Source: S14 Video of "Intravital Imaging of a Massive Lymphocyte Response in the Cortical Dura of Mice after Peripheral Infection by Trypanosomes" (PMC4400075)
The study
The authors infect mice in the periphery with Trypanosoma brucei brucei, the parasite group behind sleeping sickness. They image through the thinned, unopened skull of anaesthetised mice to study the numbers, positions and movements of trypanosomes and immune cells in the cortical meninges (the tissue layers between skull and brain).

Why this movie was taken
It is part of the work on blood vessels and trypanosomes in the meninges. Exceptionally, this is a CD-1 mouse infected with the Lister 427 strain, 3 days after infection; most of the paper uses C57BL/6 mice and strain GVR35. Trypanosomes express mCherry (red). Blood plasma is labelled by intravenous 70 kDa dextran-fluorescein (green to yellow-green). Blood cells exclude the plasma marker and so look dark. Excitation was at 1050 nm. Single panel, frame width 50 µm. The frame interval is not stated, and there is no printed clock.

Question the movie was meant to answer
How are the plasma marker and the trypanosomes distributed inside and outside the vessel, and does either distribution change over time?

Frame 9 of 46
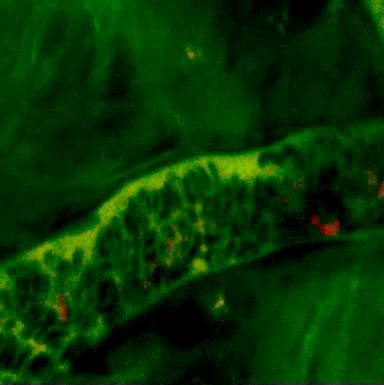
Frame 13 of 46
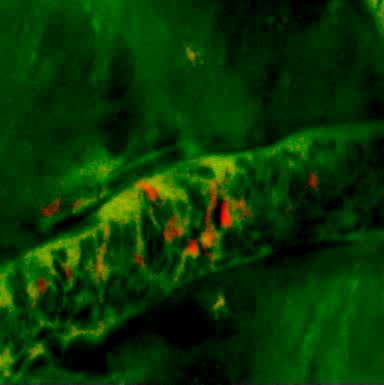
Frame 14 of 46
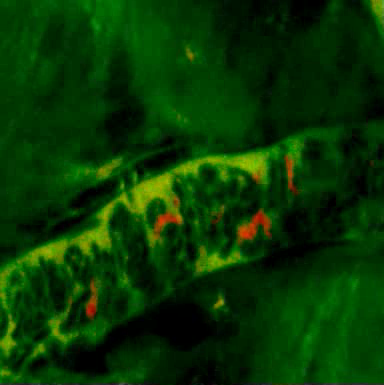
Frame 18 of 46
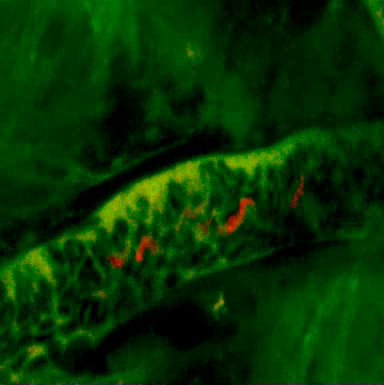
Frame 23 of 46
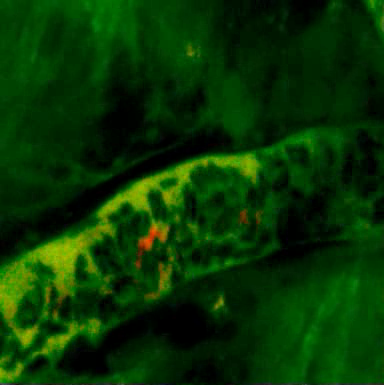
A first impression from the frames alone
A trypanosome appears outside the vessel together with a burst of plasma, suggesting bulk escape rather than active crossing. Seen: at frame 13 a dextran patch, a clear mCherry-positive body and a smaller mixed streak all appear outside the wall within one frame. By frame 14 the parasite is gone and dextran remains as a streak. No parasite is seen penetrating the wall. Inference: parasites may leave passively with plasma through a brief focal opening. That would differ from parasites migrating across endothelium one by one, and could seed the meninges early, since this is day 3. A small branch or neighbouring vessel that briefly carries blood is the main alternative.

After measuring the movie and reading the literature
Parasite leaves vessel with leaked plasma: already reported
In one vessel a sleeping-sickness parasite appears outside the wall in the same frame as a sudden plasma leak, which the authors already describe and illustrate; they do not mention that the tissue layer beside the wall then lifts away and leaves a dark gap, whose contents this movie cannot identify.

The decisive tests cannot be run on this movie: there is one optical plane, no label on the vessel lining or red cells, and no frame in which the parasite crosses the wall. Everything below rests on one vessel, two leaks and one parasite.

The observation is real. For twelve frames nothing distinctly red lies outside the vessel. In frame 13 a red body of 275 pixels sits about 4 um beyond the wall, together with a plasma patch and a mixed streak; in frame 14 the body is gone. By colour the body is a parasite, while the streak and patch could be plasma alone. Static tissue hardly moves. But the leak does not begin in that frame: a dextran spot at the wall brightens from frames 10 to 12. The same spot leaks again from frames 28-29, peaking at frame 44 with no clear parasite. Carriage with the blood would predict 0.45 to 1.4 parasites in the first leak and about 0.3 in the second. One and none were seen, which fits passive escape but does not prove it.

The paper already reports this. Its text describes two releases of plasma, the first accompanied by a trypanosome, and proposes rapid extravasation as a route into the dura. Fig 10D-F prints the frames, and the movie legend repeats it. The authors saw it once. Of the other movies I opened, only S2 could be tested, and it shows no such burst. The same group found virtually no parasites outside vessels in this strain at day 3, which weakens the idea of early seeding.

What is left is small. After the first leak the layer beside the wall lifts in 9 of 9 sampled columns, from about 1.2-1.7 to 2.3-2.5 um, and the gap turns dark. I first read this as a tiny bleed, because escaped red cells look dark in laser-made brain bleeds. A further test went mostly against that. The gap shows no recognisable cell shapes, near the leak and to its left it darkens over many frames, tissue beyond it also dims, and dextran enters it in the second leak. Red-cell escape is therefore possible (about 30%) but not shown.

I commit to a focal wall opening that let out plasma and one trypanosome (85%). A briefly filled neighbouring vessel (8%), active crossing (6%) and artefact (1%) are less likely. Whether infection, skull thinning or the laser opened the wall is untested.

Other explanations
1. A small branch or neighbouring vessel briefly perfused, about 8%. For: no endothelial label; parallel lines lie there. Against: no lumen-like dextran before frame 10, the patch is irregular and fades in 3-5 frames, and the tissue is lastingly rearranged.
2. The parasite itself opened the wall or crossed actively, about 6%. For: no frame shows the crossing, so not excluded. Against: the wall spot brightens three frames before a parasite is seen outside, and the second leak had none.
3. Artefact (drift, splice, focus jump), about 1%. Against: shift 0.25 px or less and steady speck.
Cause of the opening is a separate, untested question: infection, skull thinning or laser dose at a 50 um field. PMC3749981 found virtually no parasites outside vessels in strain 427 mice at day 3, so 'could seed the meninges early' is not supported for this strain and day.

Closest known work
PMC4400075 (opened, source) is nearest: same movie, same event, same rapid-extravasation proposal; all that is left is the lifted, dark gap. PMC3749981 (passages opened): same group, strain 427, day 3, virtually no extravascular parasites. PMC5595162 (passages opened): same group's review; no plasma-burst account in them. PMC3432051 (passages opened): brain window, leakage with parasites around venules at 48 h, but parasites in brain at 5 h without evident leakage. PMC3197572 (passages opened): laser-made brain micro-bleeds with a dark red-cell core and spreading plasma; resembles the dark gap, but there red cells spread in about 0.66 s (half-time), the bleed is far larger, and repeat bleeding was never seen over a week, whereas here there was a second leak within the movie.

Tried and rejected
My first version favoured a whole-blood bleed at about 70%. A further test found no recognisable cell profiles in the gap, slow darkening near and left of the leak, and dimming beyond the gap, so I lowered it to about 30%. Earlier gap widths measured along image columns (1.2 to 2.7 um) are replaced by perpendicular ones. Also rejected: drift or focus jump, the red body as plasma bleed-through, an automatic vessel mask that omitted the plasma edge, and S7 as a leak control. A fixed red dot at x145,y168, mainly frames 37-43, is too small to call. Red area inside the vessel is highest of all frames in frames 12-13; a link with the leak is untested.

